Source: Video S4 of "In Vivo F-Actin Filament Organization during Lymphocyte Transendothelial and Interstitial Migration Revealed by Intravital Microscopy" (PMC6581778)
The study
The authors use confocal intravital microscopy of the inguinal lymph node in living mice to film lymphocytes leaving the blood through high endothelial venules (HEVs), and to follow F-actin in these cells.

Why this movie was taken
It is part of a close look at the routes lymphocytes take across the HEV endothelium in resting, untreated lymph nodes. The host is a LifeAct-GFP mouse (the text describes chimeras made with LifeAct-GFP bone marrow), so its own leukocytes, mostly lymphocytes here, are green (LifeAct binds F-actin). Magenta is Alexa Fluor 555-labeled anti-PECAM-1 antibody, injected to mark endothelial cell junctions; it also stains endothelial cell bodies faintly. The venule wall is seen from the luminal side. Left panel: both channels. Right panel: the PECAM-1 channel alone, same field. Stated capture rate is 1 frame per 60 s; the printed clock (h:mm:ss) runs from about 4 s to 6 min 53 s. Scale bar 5 µm.

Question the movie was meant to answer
How does the lymphocyte interact with the endothelium, where relative to the cell junctions, and does the PECAM-1 pattern change over time?

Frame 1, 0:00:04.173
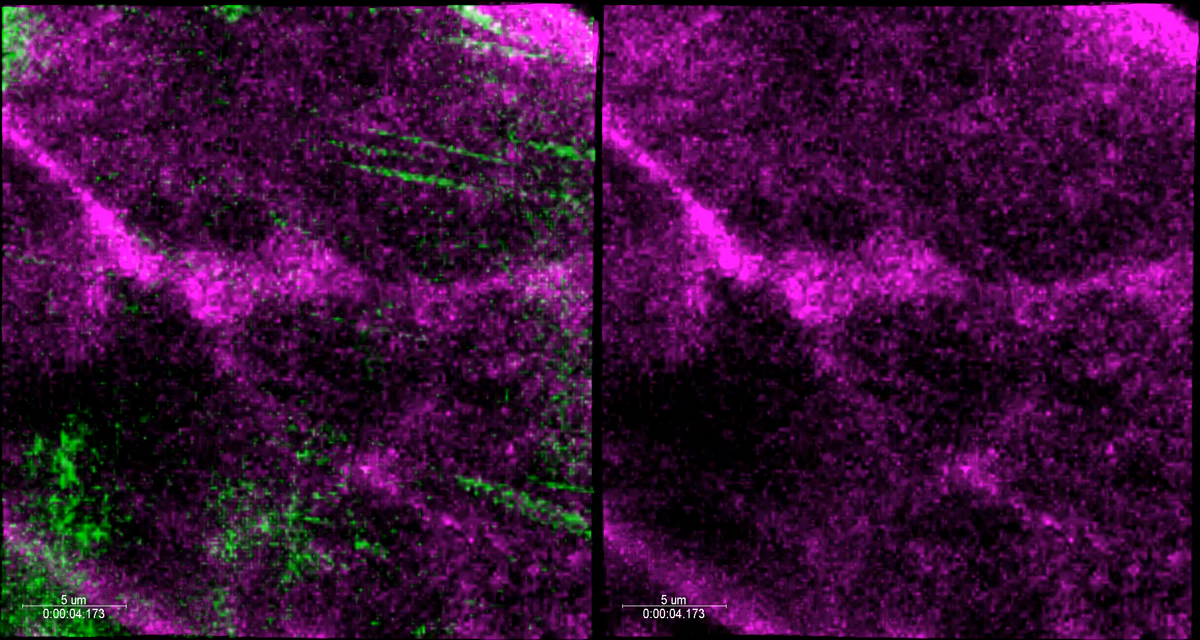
The high endothelial venule (HEV) is the gate by which blood lymphocytes enter a resting lymph node. Its plump endothelial cells are joined at borders rich in PECAM-1, a homophilic adhesion molecule. From other work, lymphocytes roll on L-selectin ligands, chemokines such as CCL21 then activate their integrin LFA-1, and they arrest and crawl before crossing, either between endothelial cells or through one cell's body. LifeAct-GFP reports F-actin in the host leukocytes, so the movie can test where a lymphocyte engages the wall and whether the junction opens, bends or stays intact.

At the start, the endothelium appears closed. PECAM-1 forms a continuous main border between neighbouring cells, narrow in one stretch and broad and patchy in the next, probably where the overlapping membranes tilt toward the viewer. A fainter border seems to branch from it toward a small PECAM-1-rich spot, possibly where several cells meet. The endothelial surfaces between carry only weak, grainy label, and no obvious PECAM-1-lined pore is present.

No lymphocyte is clearly engaged with the central junctions yet. The parallel LifeAct streaks are probably blood-borne leukocytes passing too fast for the scan to capture their shape, which suggests flow continues. Diffuse LifeAct patches away from the main border may be slower leukocytes at or beneath the wall, but their depth is unresolved.

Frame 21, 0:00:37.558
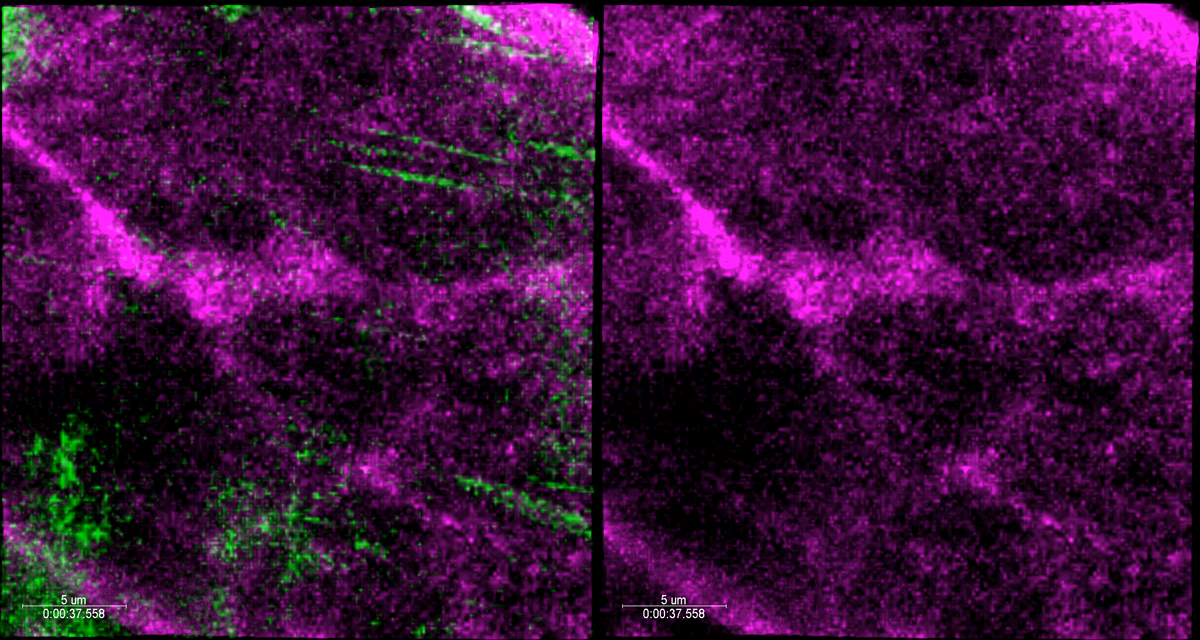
The endothelium shows no measurable change here. The main PECAM-1 border, its broad patchy stretch and the fainter branch all keep their shape, and no lymphocyte has arrived at the central junctions. This is not evidence that the junctions were stable for half a minute. Even the grain of the LifeAct signal repeats, so the clock is almost certainly advancing over the same captured moment.

The same point matters for the LifeAct streaks. Their persistence does not mean that they are fixed, F-actin-rich structures, nor does it weaken the idea that they are leukocytes carried past in the flow. Likewise, the diffuse LifeAct patches cannot yet be called arrested cells. Only a genuinely new scan can separate passing leukocytes from adherent ones, so the wall's resting layout remains the baseline for judging any later displacement of PECAM-1.

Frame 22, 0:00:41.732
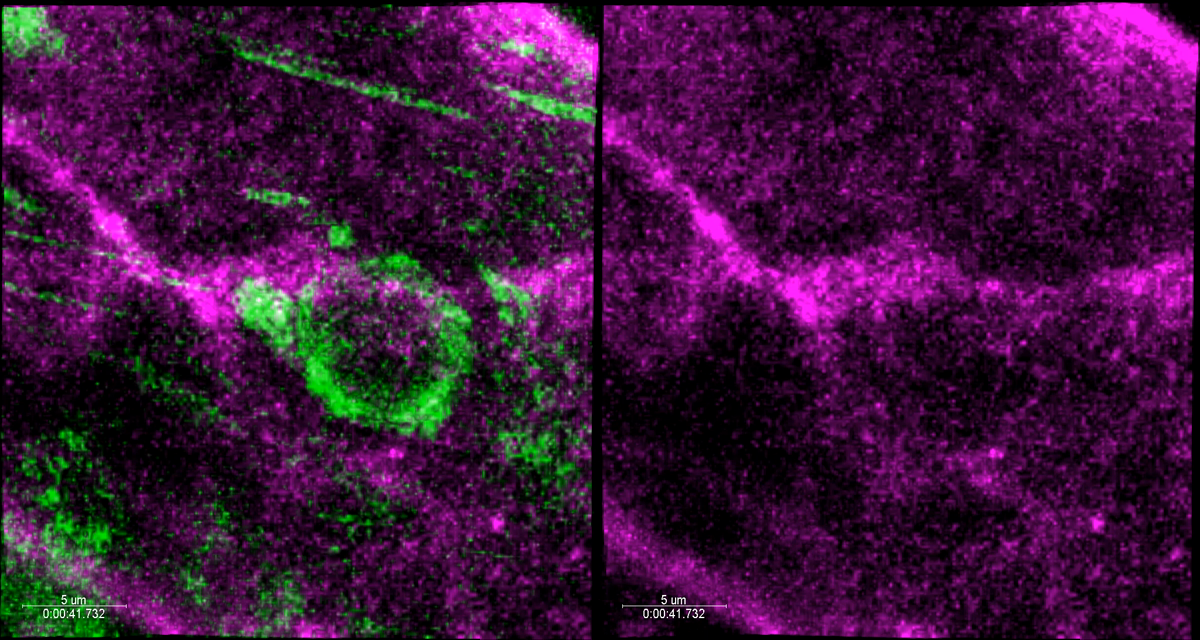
A lymphocyte has now engaged the wall beside the main endothelial border. It arrived between scans, and its sharp, unsmeared outline means that it moved little during this one, unlike the cells passing in the flow. Arrest by activated LFA-1 is the likely cause, though slow crawling would also fit. LifeAct forms a cortical ring about 8 µm across around a dim interior, probably mostly nucleus. An F-actin-rich lobe about 3 µm wide, apparently continuous with the ring, reaches the broad, patchy PECAM-1 stretch. It could be a leading protrusion testing the junction, but a trailing uropod or a second small cell touching the first is also possible until the cell moves.

The PECAM-1 border still runs past the cell without a clear gap or encircling ring, so contact has not visibly opened the junction, and overlap in this view does not prove penetration.

The earlier LifeAct streaks are gone and new ones lie elsewhere, supporting fast-passing leukocytes. The patch at the lower edge of the wall persists, as expected of a slower or adherent cell.

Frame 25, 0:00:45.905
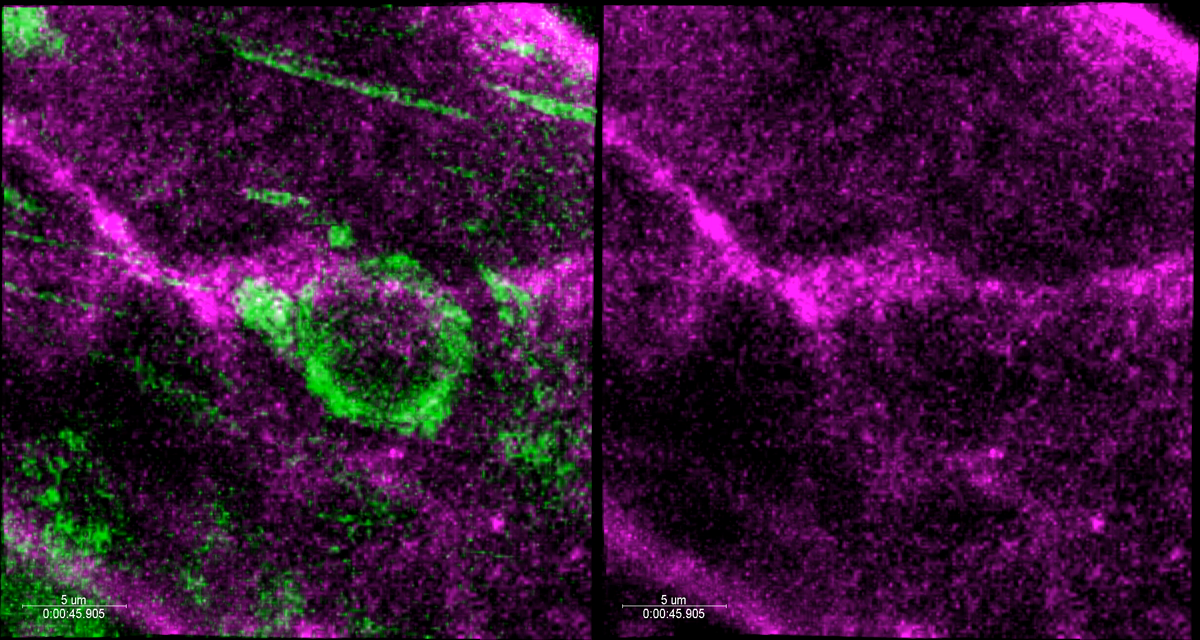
The lymphocyte and the endothelium show no new behaviour here. The LifeAct ring, its lobe at the broad PECAM-1 stretch, and even the passing-cell streaks repeat unchanged, so this is almost certainly the same scan held under an advancing clock. It cannot tell us how long the cell stays attached or whether the lobe is advancing. LFA-1-mediated arrest remains the likely explanation for the cell's sharp outline, but slow crawling, or a cell already beneath the endothelium, would also fit.

PECAM-1 remains traceable beside the cell, though the border is thin and weak between the broad stretch and the brighter segment beyond it. That could be ordinary variation in junction tilt or label rather than opening, and only a new scan showing it widen, bend or ring the lobe would favour passage there.

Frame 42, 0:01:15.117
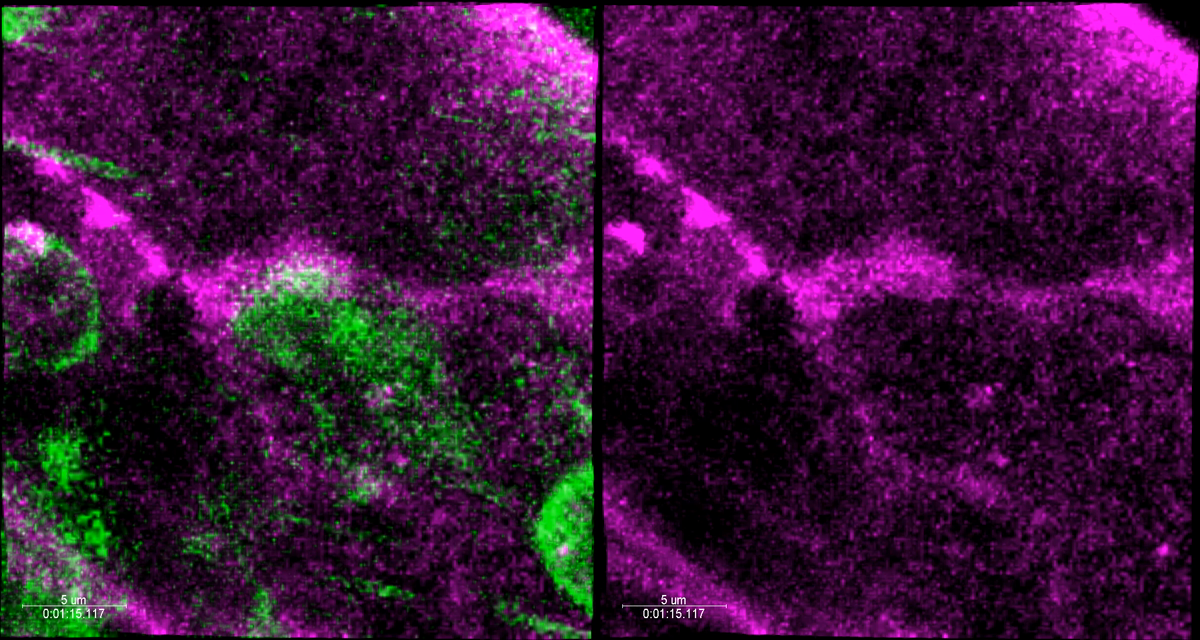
The lymphocyte at the central border has changed its contact with the wall or been replaced by another; scans nearly 40 s apart cannot say which. Instead of a cortical ring around a dim interior, LifeAct now forms a diffuse patch about 10 µm long, its denser end overlapping the broad PECAM-1 stretch. If it is the same cell, it probably shifted toward the junction by a few micrometres and spread against the wall, which would show its F-actin-rich cortex face-on, or changed depth. Detachment and replacement would also fit.

The endothelium keeps the broad stretch without a clear PECAM-1-lined pore, so passage is not shown. The neighbouring narrow border looks more beaded, with a dark pocket about 3 µm wide beside it. This lacks LifeAct too, so it may be local remodelling or a change in wall height.

Two more leukocytes have appeared at the field edges. One carries a PECAM-1-rich cap, either a contact with endothelial PECAM-1 or antibody bound to its own PECAM-1.

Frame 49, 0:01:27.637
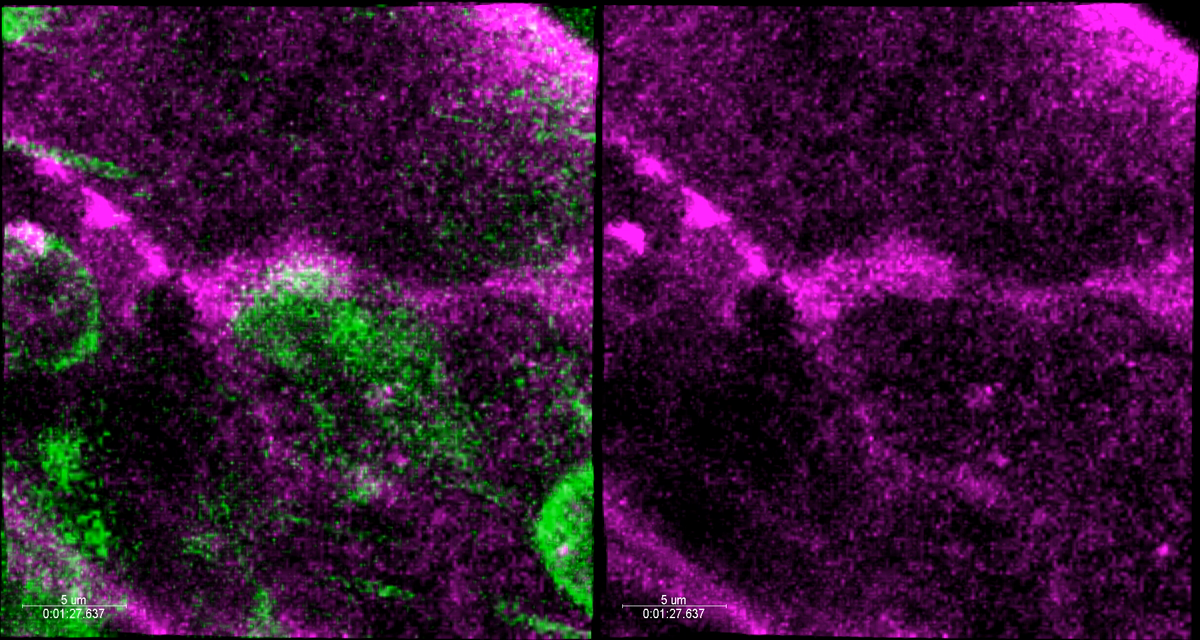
The lymphocyte and the endothelium show no new step here. The diffuse LifeAct patch, the PECAM-1 border and even the passing-cell streaks repeat in fine grain, so this is almost certainly one held scan and says nothing about how long the contact lasts.

The held view does show where contact occurs. The lymphocyte's F-actin-rich end overlaps the broad PECAM-1 stretch, while the rest of it lies in the angle between that border and the fainter branch, probably near a corner where several endothelial cells meet. In a culture model of brain endothelium, about 40% of T cells crossed at three-cell corners (PMC8121105), but no PECAM-1-lined opening is visible here, so crawling over the junction or lying beneath it remains possible.

The ring-shaped cell and this patch appeared less than 38 s apart. If they are one cell, a shift of a few micrometres in that time fits ordinary lymphocyte crawling.

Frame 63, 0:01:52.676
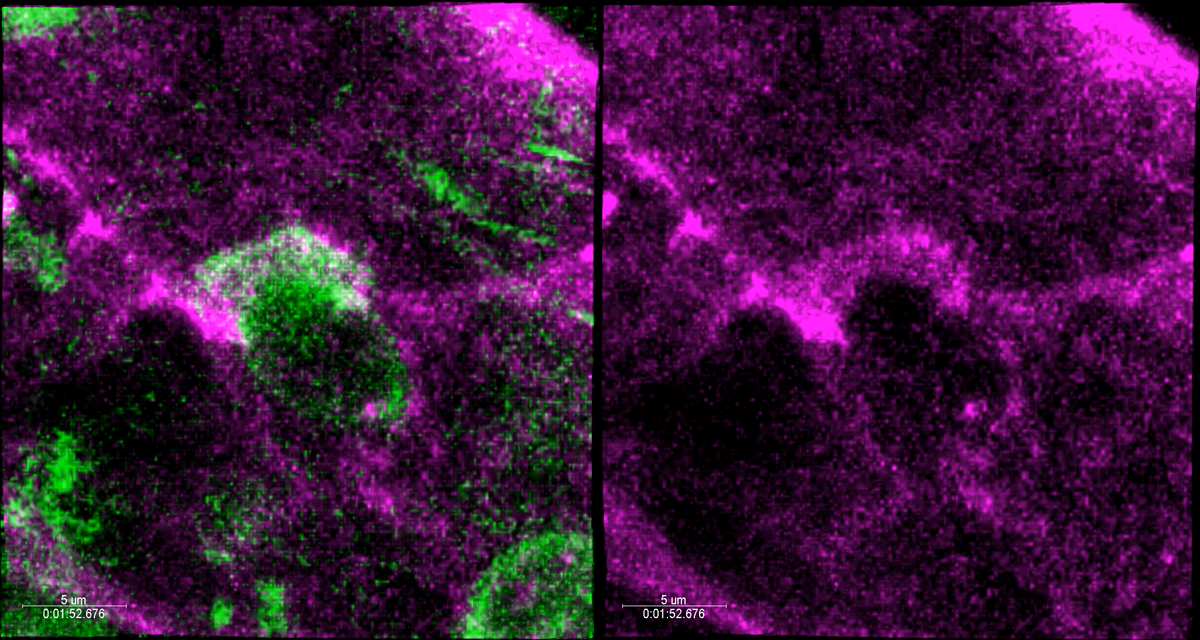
The lymphocyte now has clear front-to-rear polarity at the border. Its LifeAct signal has gathered into a fan-like cap about 8 µm wide over the broad PECAM-1 stretch, with a dimmer, rounded body behind, probably holding the nucleus. Branched actin polymerisation probably builds the cap as a lamellipodium spreading over or under the overlapping endothelial edges. The similar place and orientation favour one lymphocyte persisting since the last scan.

The endothelial border has changed with it. PECAM-1 now arches around the near end of the cell body, which sits in a PECAM-1-poor recess, and a dense accumulation about 2 µm wide has formed at the flank. The cell may be pushing the junction aside or starting to part it, but the arch is not a closed ring and depth is unresolved, so passage remains unproven.

The neighbouring dark pocket has enlarged, and the beaded border beside it has shifted by 1–2 µm. An unlabelled leukocyte, possible in a chimera, could be pressing there, as could altered wall height.

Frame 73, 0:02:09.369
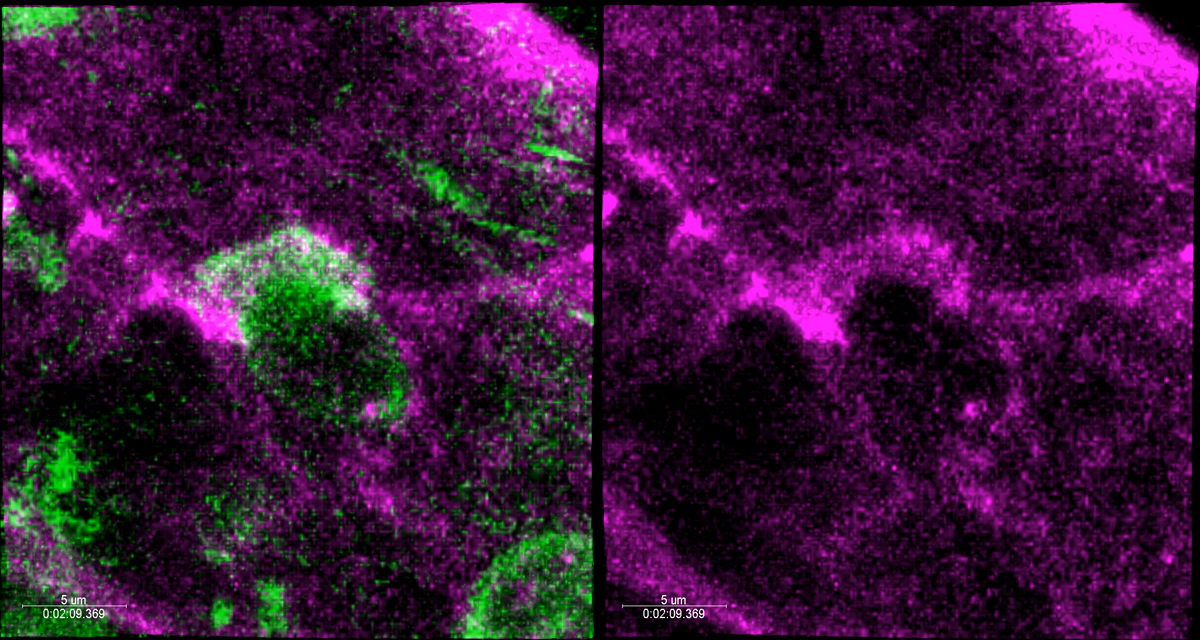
The lymphocyte and the endothelium show no new step here. The F-actin cap, the PECAM-1 arch and even the passing-cell streaks repeat in fine grain, so this is almost certainly one held scan and says nothing about how long the contact lasts.

The held view does clarify the contact. The PECAM-1 arch joins the border on both sides and bulges about 3 µm beyond the line between them, away from the cell body. That suggests a junction bent around the lymphocyte rather than plainly broken. The arch also overlaps most of the LifeAct cap instead of only outlining it, as expected if tilted endothelial membranes lie over or under the protrusion. PECAM-1 on the lymphocyte itself could add to this signal.

The cell body excludes most PECAM-1 label, so it probably displaces endothelial membrane at this depth. Whether it presses into the wall from the lumen or is already partly within it remains unresolved.

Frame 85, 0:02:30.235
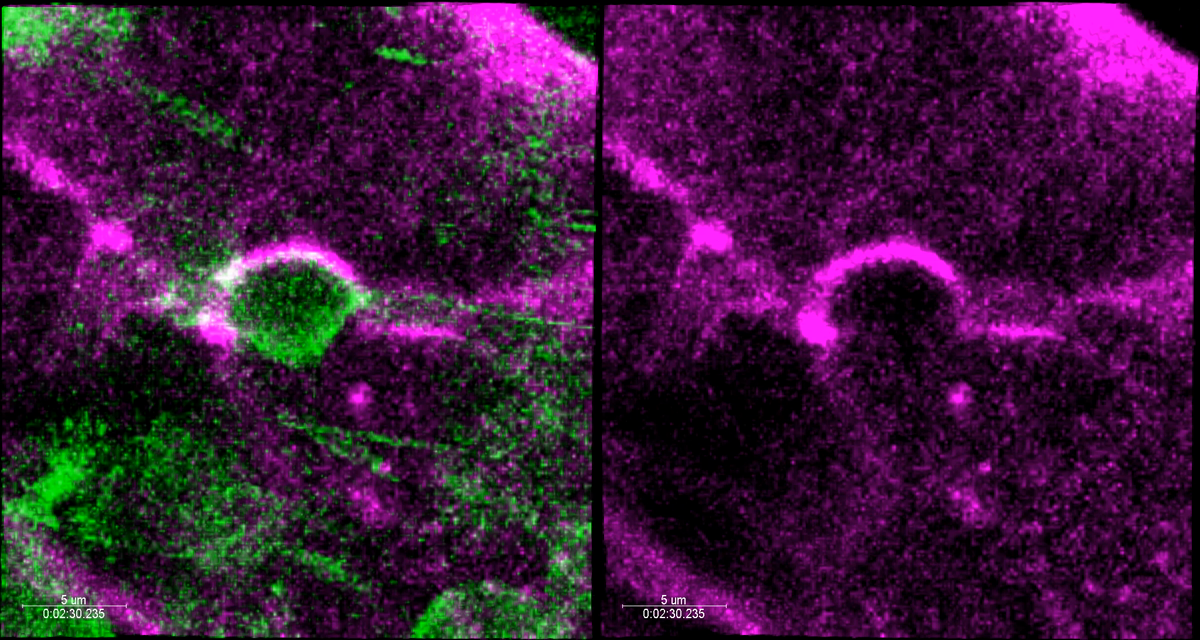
The lymphocyte now sits in the endothelial border, with the junction bent sharply around it. PECAM-1 has condensed from a diffuse band into a crisp arch about 1 µm thick and 6–7 µm across, bowing almost 4 µm beyond the line between the dense flank and the border segment on the other side. The endothelial edge has probably been pushed upright against the cell, so its junctional membrane is seen edge-on; PECAM-1 recruitment could add to this.

The lymphocyte's body has rounded to about 6 µm and its broad F-actin cap is gone. LifeAct now rims the whole body and is strongest at the dense flank, where an F-actin-rich extension reaches about 3–4 µm past the arch. The whole cell therefore spans about 11 µm, as if a front were being sent along or under the junction while the nucleus waits in the gap.

A rotated three-dimensional view of this same moment, published by the same authors, places the body between PECAM-1-rich walls several micrometres deep, with its rounded, probably trailing end bulging 1–2 µm into the lumen. This favours a lymphocyte partway between endothelial cells. However, PECAM-1 forms only a half-ring, so an indented but sealed junction remains possible.

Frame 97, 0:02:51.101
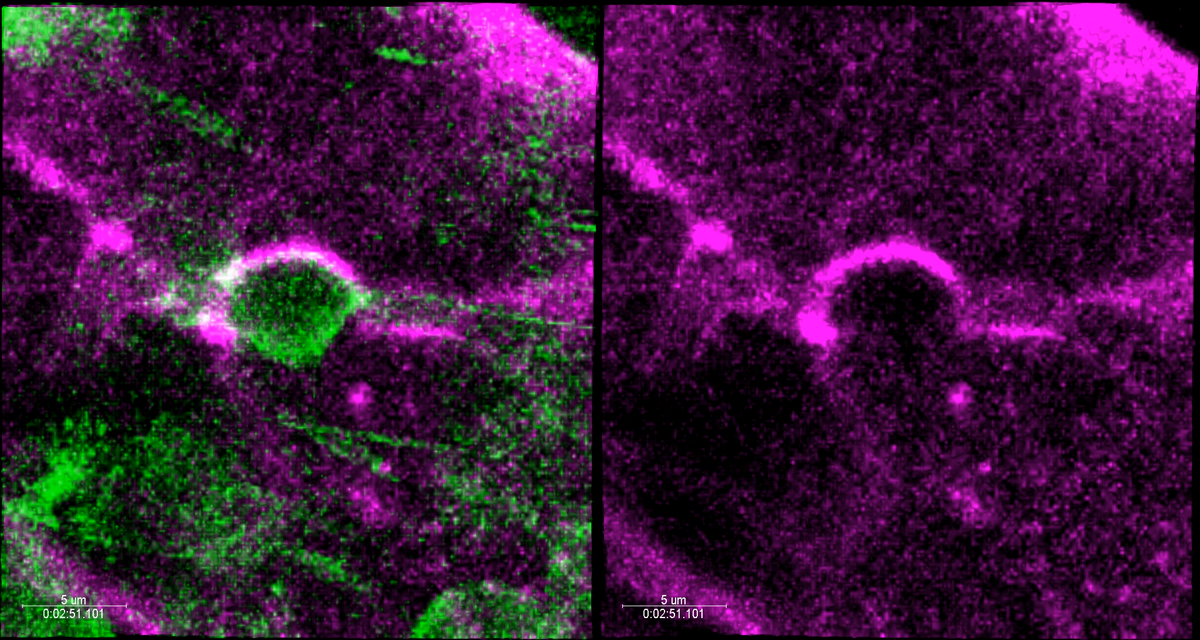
The lymphocyte and the endothelium show no new step here. The PECAM-1 arch, the LifeAct-labelled cell body and even the passing-cell streaks repeat in fine grain, so this is almost certainly one held scan. It does not show that the lymphocyte paused or that the junction stayed bent for 20 s.

The held view does show that the junction is remodelled unevenly. The arch runs almost without a break into the dense flank, where LifeAct overlaps PECAM-1 most strongly, so the lymphocyte's F-actin-rich edge probably presses closest to the endothelial membrane there. At its other foot, the arch ends about 2 µm from the next sharp border segment, with only weak PECAM-1 between. That gap persists in the rotated view of this moment, so it is not simply a trick of viewing angle. It could be where the endothelial edges are starting to part, but a weakly labelled stretch of intact junction would look the same. The side of the lymphocyte facing away from the arch has no PECAM-1 rim, so a complete pore is still not shown.

